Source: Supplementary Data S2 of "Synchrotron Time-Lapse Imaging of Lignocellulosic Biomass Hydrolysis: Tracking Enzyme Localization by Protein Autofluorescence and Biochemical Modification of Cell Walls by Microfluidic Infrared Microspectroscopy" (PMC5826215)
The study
The authors put thin maize stem sections in a cellulase preparation and use synchrotron deep-UV fluorescence and infrared microspectroscopy to follow enzymes and cell walls over time without labelling either.

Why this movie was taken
It is one of two 10× experiments with enzyme. A 16 µm cross-section (genotype F2, embedded, with starch and protein removed) lies in diluted Celluclast at room temperature. The region sampled includes parenchyma and vascular bundles under the rind; nothing is labelled in the frames. Excitation is at 275 nm. Yellow: protein autofluorescence (327-353 nm), reporting enzyme. Blue: autofluorescence of phenolic compounds (420-480 nm), reporting cell walls. White: both together. Images are corrected for background and uneven illumination. The printed clock runs from 1 to 72 min; the methods give one image about every 6 min. Field about 1.1 mm wide.

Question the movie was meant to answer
Where is the enzyme relative to the cell walls of different cell types, and what, if anything, happens to those walls over time?

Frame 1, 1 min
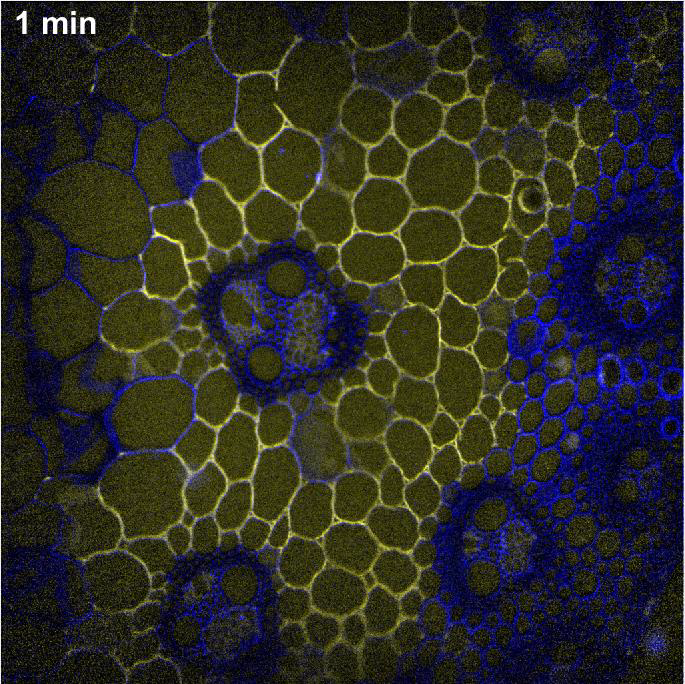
Celluclast, a *Trichoderma* cellulase mixture, has just met a maize stem section whose cells offer it very different walls. Thin-walled parenchyma surrounds vascular bundles, in which wide xylem vessels and a cluster of small phloem cells sit inside a sclerenchyma sheath. Toward the rind, the cells become smaller and the bundles more crowded. In grasses, ferulate and coumarate decorate the hemicellulose and lignin, and lignin stiffens the wall and generally limits enzyme access. Cellulases must bind cellulose before cutting it into soluble sugars. Their tryptophans probably supply most of the protein signal, so the experiment can ask which walls capture enzyme and whether those walls then disappear.

At 1 min, enzyme already fills the open lumens as a dilute solution and is concentrated on the parenchyma walls between the bundles and the rind tissue. Binding there is therefore fast, or began before the clock. Bundle sheaths and walls near the rind show mainly phenolic signal, as do many large parenchyma cells on the pith side, so cell type alone does not predict binding. Lignin could also mask bound enzyme by absorbing ultraviolet light. The wall network is mostly continuous; the few broken walls are probably sectioning damage. One frame cannot show hydrolysis.

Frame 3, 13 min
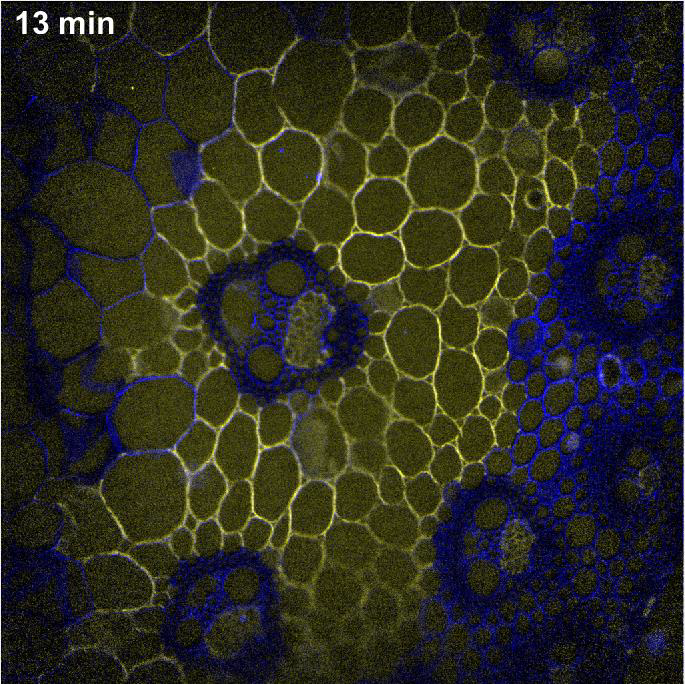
The enzyme-coated parenchyma is probably beginning to come apart, while the phenolic-rich tissues hold. Walls between the two lower bundles stay traceable at 7 min but are dim and blurred by 13 min, and some bright walls on the pith side of the central bundle also fade. Cellulases probably thin these walls by releasing soluble sugars, shedding enzyme or loosening the walls enough to move out of focus. Local defocus or enzyme desorption alone could look similar, so wall loss is not yet proven. Many neighbouring parenchyma walls remain sharp and enzyme-rich, so the change is patchy.

In several bundles, the phloem now shows protein signal more clearly against its phenolic background, consistent with enzyme entering its thin, generally unlignified walls. Around the central bundle's protoxylem, the pale fringe has largely disappeared, perhaps through loss of thin-walled tissue. Sclerenchyma sheaths and phenolic-rich walls near the rind keep their architecture and capture little visible enzyme, as do many large pith-side cells.

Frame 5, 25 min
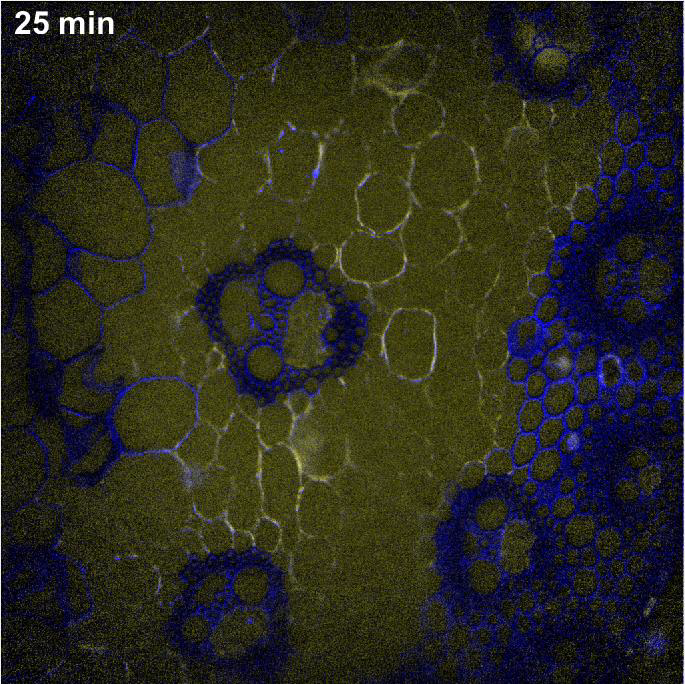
Cellulases now appear to be dissolving the enzyme-coated parenchyma. By 19 min many walls have dimmed, especially between the central bundle and the rind; by 25 min most are missing or reduced to broken arcs, leaving diffuse protein signal like that of the surrounding solution. Focus loss is now a poor general explanation, because neighbouring sheaths and surviving walls remain sharp. Desorption alone is also unlikely, since pale walls that carried both signals lose their phenolic signal too. Cutting the cellulose probably releases bound enzyme and frees phenolic-bearing fragments.

Digestion is uneven, and the walls that keep more of their signal tend to be those that carried more phenolic relative to protein at 7 min. The link is weak, but it fits phenolics slowing access within the parenchyma too. The remnants also grow paler as protein falls faster than phenolics. The central bundle's phloem loses its fine network, consistent with digestion of its thin walls. Sclerenchyma, xylem, rind-side tissue and many phenolic-rich pith-side cells persist, supporting restricted enzyme access, although masking of bound enzyme remains possible.

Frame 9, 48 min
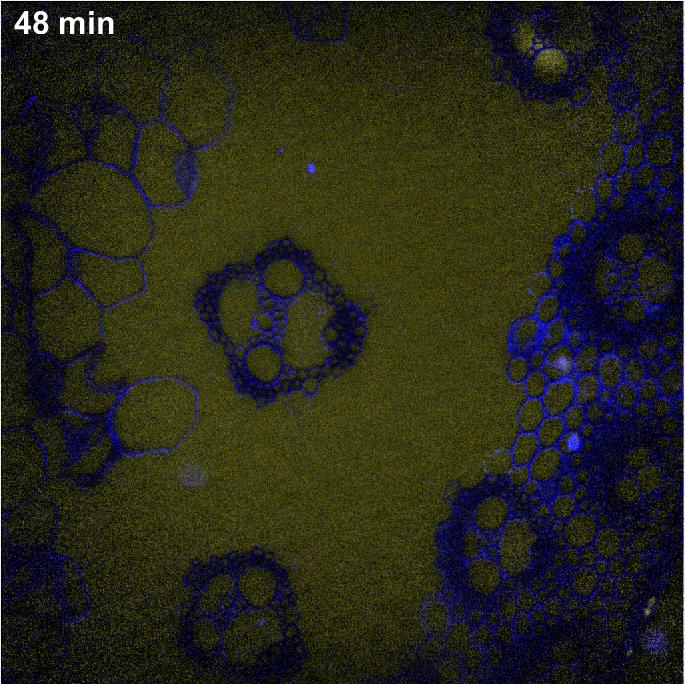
Cellulases finish removing the enzyme-coated parenchyma, leaving the central bundle as an island of sclerenchyma and xylem around an emptied phloem. Most remaining walls break up by 30 min, only fragments persist at 36 min, and almost nothing is left by 42 min. The slowdown probably reflects exhausted accessible wall rather than failing enzyme.

The isolated cell between the central bundle and the rind shows an order: its wall loses protein signal relative to phenolics by 30 min, splits into phenolic-rich arcs by 36 min, then vanishes. Loss of cellulose binding sites could release enzyme before the last phenolic-bearing material disperses.

The lower bundle shifts about 12 µm farther toward the rind, some 8 µm of it by 30 min, probably because dissolving parenchyma no longer anchors it. Phenolic-rich pith-side walls persist, though some upper ones dim. One rind-side cell loses a bright rim while its dark lumen fills with protein signal, so enzyme solution has probably replaced a trapped air bubble; its phenolic outline stays.

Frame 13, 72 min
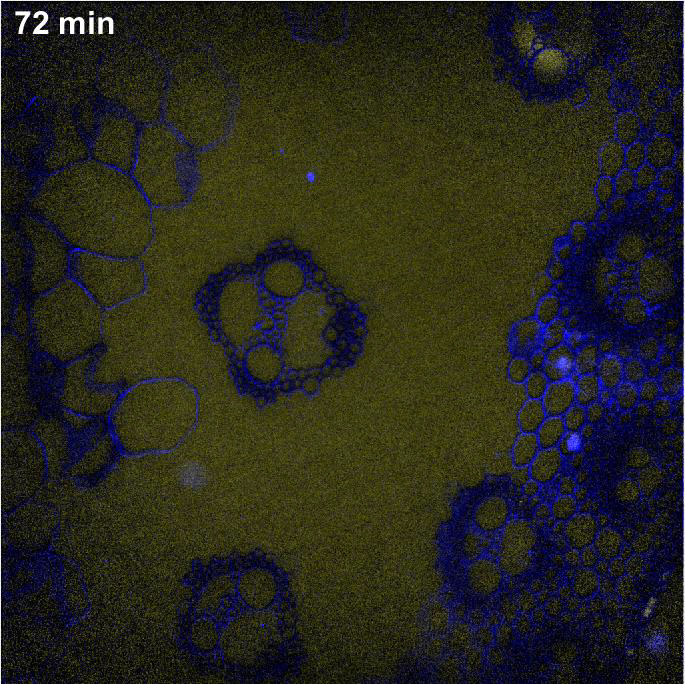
Hydrolysis has almost stalled because the cellulases have used up the walls they can readily open. Only scraps go during these 24 minutes: the faint cell outline beside the right-hand lower bundle breaks into fragments by 54 min and is gone by 72, and a few loose wall arcs along the rind-side margin also disappear. This slow trimming suggests some enzyme is still active, though fragments could simply detach.

Sclerenchyma, xylem, intact rind-side cells and most phenolic-rich pith-side walls keep their outlines, although some upper pith-side walls look fainter. Protein still fills the cleared space and lumens, so resistance is not explained by enzyme failing to arrive. The pith-side walls are thin yet survive, which makes wall chemistry, probably lignification limiting access to cellulose, a better explanation than thickness.

Persistent phenolic signal does not prove intact cellulose, and Celluclast works slowly at room temperature, so these walls are resistant only on this timescale.

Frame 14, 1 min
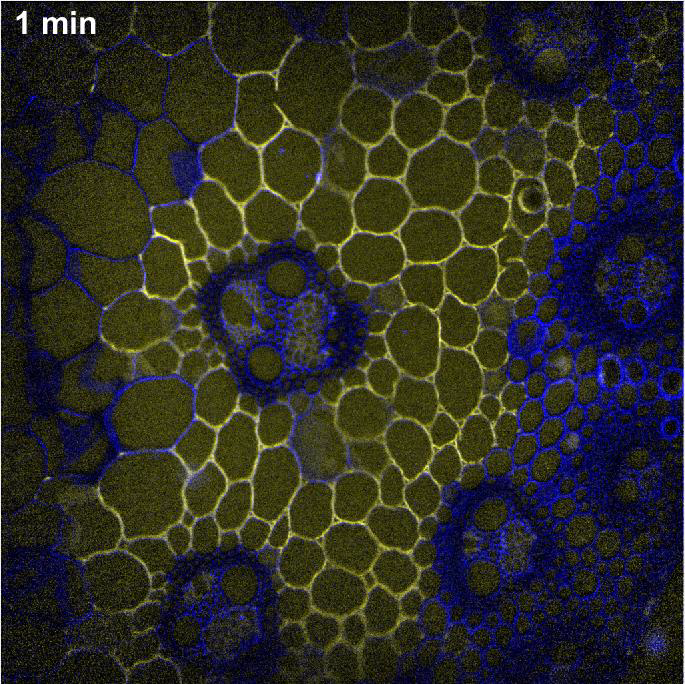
The walls have not regrown: the clock has returned to 1 min, so the recording has restarted on the same section. A cellulase mixture and dead, fixed walls could not rebuild this tissue. The return does allow a direct comparison of start and finish.

Nearly every parenchyma wall that carries strong protein signal at 1 min is absent at 72 min, while most sheath, xylem, rind-side and pith-side walls dominated by phenolics survive. Early enzyme binding therefore largely predicts digestion here, consistent with accessible cellulose governing both. The match is imperfect: a hazy, phenolic-outlined cell just below the central bundle also disappears, so phenolic signal alone does not guarantee resistance. Its wall may be only lightly lignified, or it may have washed away as its neighbours dissolved.

Phloem networks present at 1 min in several bundles are mostly empty by 72 min, extending the loss noted in the central bundle. Without an enzyme-free control in this movie, cellulolysis remains the best inference.

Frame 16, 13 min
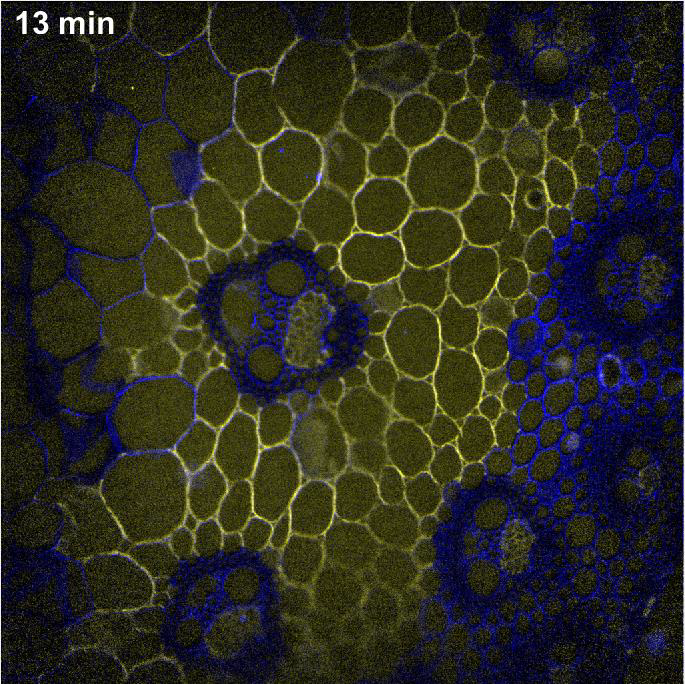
Cellulases first load further onto most parenchyma walls and then open them. By 7 min wall protein signal has risen about 15% above its 1 min excess over the lumens, both below the central bundle and on its rind side, while wall phenolic signal hardly changes. Enzyme is therefore still binding there. Walls on the pith side of the central bundle and between the lower bundles already lose signal by 7 min, so digestion starts locally; most regions dim by 13 min. The lag suggests that many cuts accumulate before a wall visibly fails. Phloem protein signal is also stronger by 7 min in the central and lower right-hand bundles, so enzyme probably enters this tissue before dissolving it.

One parenchyma lumen near the rind holds a dark sphere with a bright rim that shrinks markedly by 13 min, probably a trapped air bubble dissolving or escaping as enzyme solution replaces it. Several bright phenolic rings around dark lumens in and near the right-hand bundle also disappear. They may be bubble edges, so their loss should not count as wall digestion.

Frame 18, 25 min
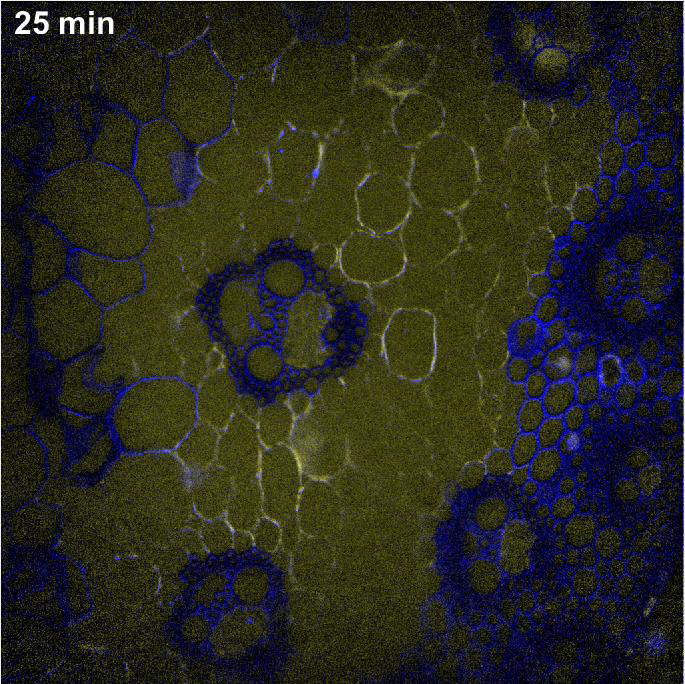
The cellulases have now entered their fastest phase, and in places they take the parenchyma wall by wall, so that one cell can lose some faces and keep others. At 19 min many walls are dimmer but still traceable, and by 25 min most are gone or reduced to arcs. On the pith side, the large cell below the phenolic-outlined round one loses its enzyme-coated sides but keeps the phenolic-rich wall it shares with that neighbour. Another cell farther up keeps its pith-facing wall and loses the opposite one. Wall chemistry probably varies around a single cell, so resistance can follow individual faces.

The ring-shaped cell beside the central bundle is different: it stays closed while its neighbours vanish, then looks boxier, perhaps because it has lost their support.

Phloem breaks down alongside the parenchyma: its network blurs by 19 min and is mostly diffuse by 25 in the central and lower right-hand bundles. The dark sphere is gone by 19 min, supporting a dissolving or escaping bubble.

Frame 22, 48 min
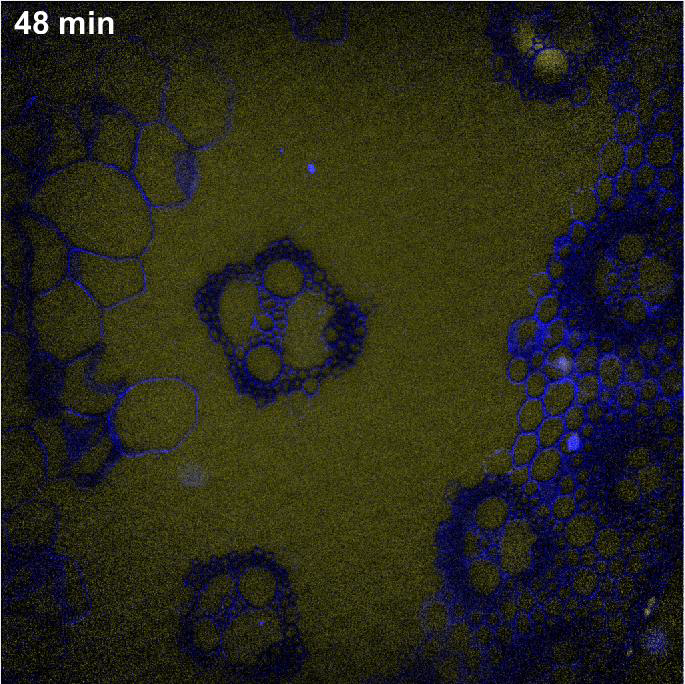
Cellulases finish clearing the parenchyma, and the last walls to go show that attachment as well as chemistry may shape the order. Free walls mostly fragment by 30 min, but the small cell joined to the underside of the central bundle's sheath stays recognisable at 36 min and leaves only a faint ghost at 48. Walls abutting sclerenchyma may be slightly lignified, or anchoring may simply hold weakened wall in focus.

A phenolic-rich speck on a parenchyma wall beside the central bundle drifts about 11 µm while that wall breaks up, then slows once the wall is gone. A smaller speck nearby does not move. Strong flow sweeping everything away is therefore unlikely; the drifting speck may have followed its loosening wall.

Upper pith-side walls fade progressively rather than collapsing, suggesting intermediate resistance. The lower bundle moves rindward mainly while the last walls around it break, and only 2-3 µm after 36 min; the central bundle barely moves.

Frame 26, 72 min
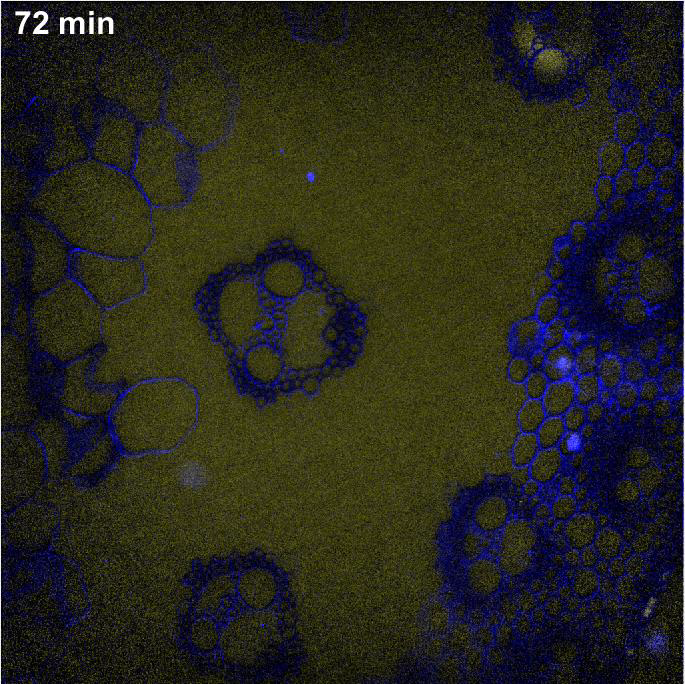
The boundary the cellulases have reached is probably set by the walls. The outermost surviving rind-side cells and the ring-shaped pith-side cell are bathed on both faces, in lumen and cleared space, yet their phenolic outlines hold for these 24 minutes. Protein reaches these surfaces, so resistance probably lies within the wall, where lignin and cross-linked hemicellulose could block the pores or cover the cellulose. In a model system, a Trichoderma cellulase binds less and moves less on heavily lignified cellulose [PMC10799419].

Only the margin is still trimmed. The cell beside the right-hand lower bundle breaks up by 54 min, leaves faint traces through 66 and is gone by 72. This gradual loss fits continued hydrolysis better than sudden detachment, though loosening could contribute.

The phenolic-rich speck creeps about 14 µm, most of it by 60 min, while nearby walls hold still. Such slow movement argues against strong flow across the cleared tissue.

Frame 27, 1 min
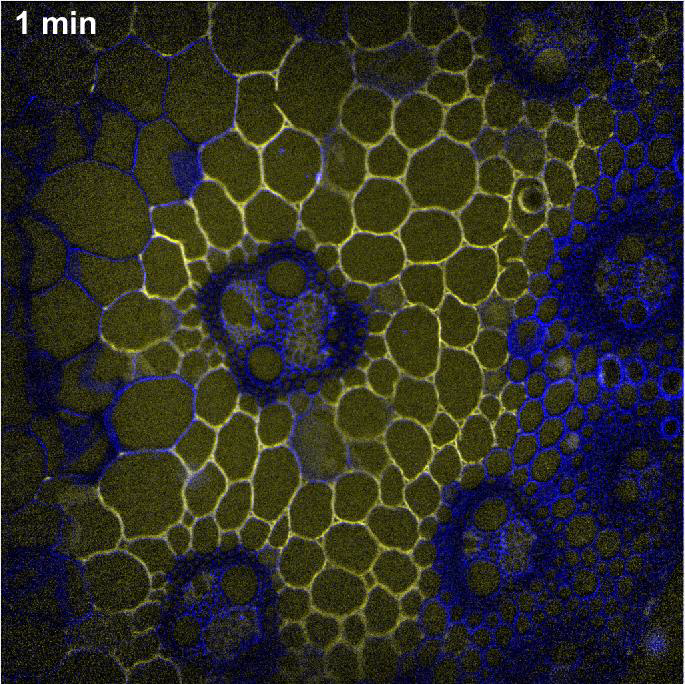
The recording restarts again on the undigested section: dead walls cannot regrow, so the return to 1 min is not recovery. Comparing the endpoints adds a mechanical result. By 72 min the lower bundle lies roughly 28 µm rindward of its starting position, yet its two large xylem vessels keep their spacing. It therefore moved as an intact unit, with the parenchyma probably having served as its tether, while the central and right-hand lower bundles hardly moved.

The enzyme also removed slightly more than the protein-rich walls. Along the upper rind-side margin, some cells already outlined by phenolics at 1 min are missing at 72, whereas similar cells deeper in survive. Lignification probably rises gradually toward the rind, leaving the outermost phenolic walls partly digestible, though loss of support could have detached them instead. Phenolic signal thus marks likely resistance rather than guaranteeing it.

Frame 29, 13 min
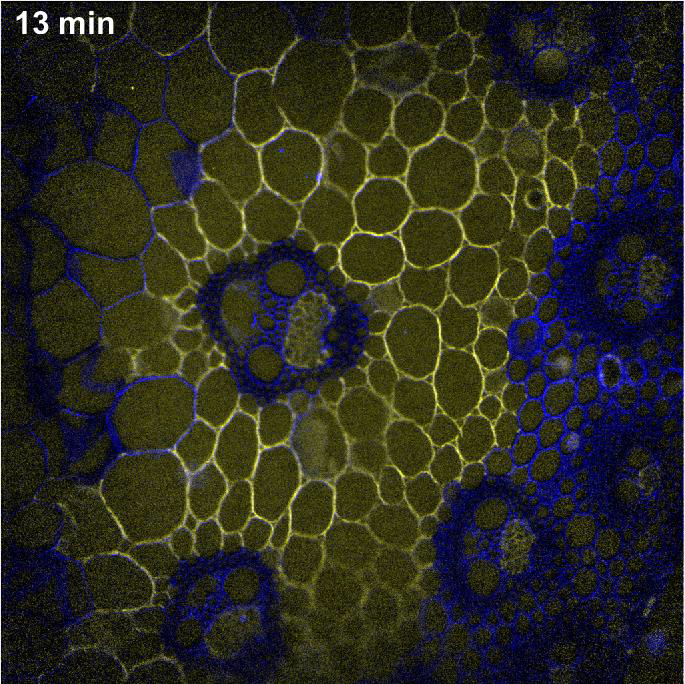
The cellulases are extending their reach to walls that at first looked poorly bound, while opening the most exposed parenchyma. The hazy, phenolic-outlined cell below the central bundle gains protein signal by 7 min and more by 13, chiefly over the half of its haze facing the pith. The phenolic signal there stays level, so this is added protein rather than a shift in balance. Similar hazy cells near the upper bundle also gain. Their haze probably comes from an end wall seen face-on, into which enzyme may penetrate more slowly than into walls cut open at the section face. Late binding may explain why early phenolic signal does not mark this cell as free of enzyme for long.

Strong binding does not set the speed of digestion. One of the brightest walls, on the pith side of the central bundle, is thin and dim by 13 min, while other bright walls remain sharp; local cellulose accessibility and wall cohesion probably matter too.

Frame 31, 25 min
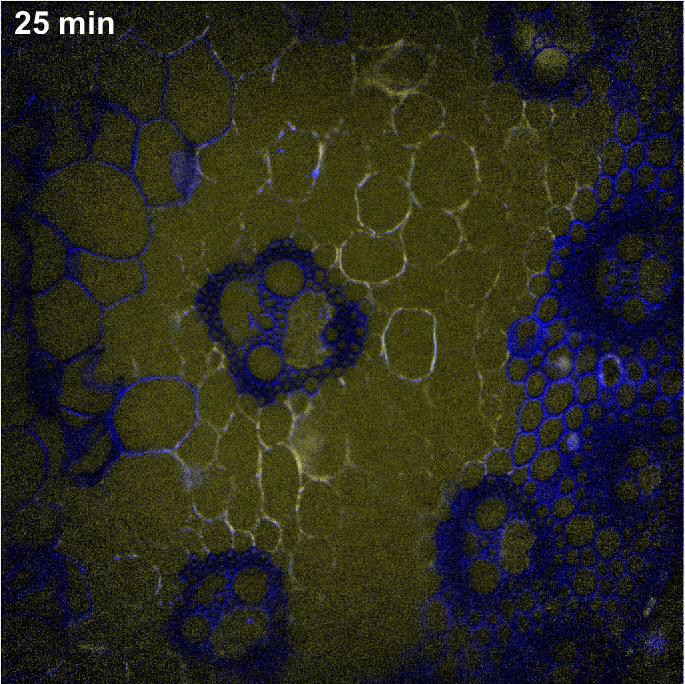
The cellulases leave some parenchyma cells as nearly closed rings while the neighbours sharing their walls disappear. Most of this loss falls between 19 and 25 min. Beside and above the central bundle, three large cells keep much of their outline after adjoining walls have gone, and a double contour appears where two of them meet. Each shared wall has a layer from either cell, so one layer probably outlasts its partner and the two separate as the material between them weakens. Resistance can thus follow whole cells as well as single walls.

The hazy cell below the central bundle gains protein signal over its end wall by 19 min and still holds a diffuse patch at 25, after its rind-side neighbours have vanished. Similar hazy cells near the upper bundle also leave remnants. This supports late enzyme binding followed by late digestion, although a face-on wall may simply stay visible longer.

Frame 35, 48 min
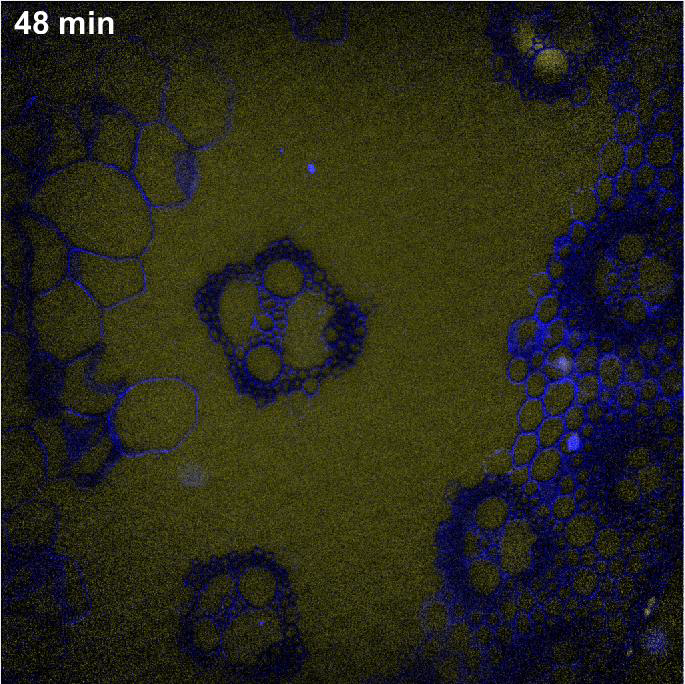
The cellulases overcome the last enzyme-coated parenchyma, so the surviving rings had a delay of minutes rather than lasting resistance. Two of the three large rings beside and above the central bundle are scattered arcs by 30 min, and the third opens at both ends; its phenolic-rich sides stay almost in place until 36 min and are gone by 42, more like dissolving where they stand than drifting off.

The hazy end wall below the central bundle mostly vanishes by 30 min, before the side wall next to it. This weakens my suggestion that face-on walls simply stay visible longer and fits late binding followed by digestion. A phenolic-rich patch on an upper pith-side cell, probably also an end wall, persists through 48 min, so chemistry probably matters more than orientation.

Digestion also trims the pale walls joined to the ring-shaped pith-side cell back to its outline, sparing the ring itself. The resistant boundary may thus follow that cell's own wall layer.

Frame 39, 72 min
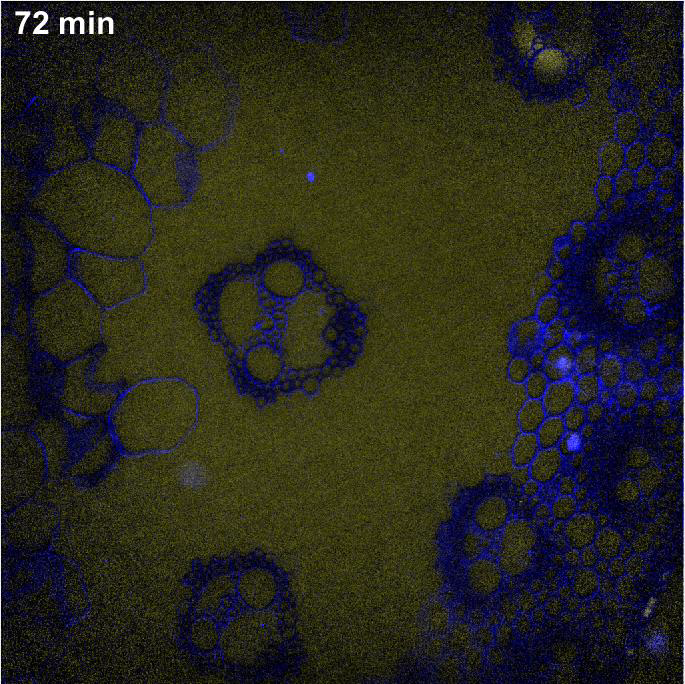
The cellulases remain present around the resistant walls but remove only weak margins. Along the upper rind side, the broken outline of one small cell disappears and a nearby arc of another fades to a trace, while adjoining phenolic-rich cells stay closed. These outermost cells probably sit where lignification becomes enough to block access to cellulose.

In a bright patch inside a surviving rind-side cell, emission in the phenolic band rises by about a third while protein signal falls by nearly a fifth, yet the surrounding walls do not open. Enzyme desorption could explain only the fall. The rise is confined to such patches, so it is probably a chemical change in trapped material, perhaps caused by repeated 275 nm exposure. A changing signal ratio without wall loss therefore need not mean digestion.

Protein signal shows presence, not activity. Released sugars may inhibit the cellulases, or ultraviolet exposure may damage them, although selective survival still favours wall resistance as the main cause.

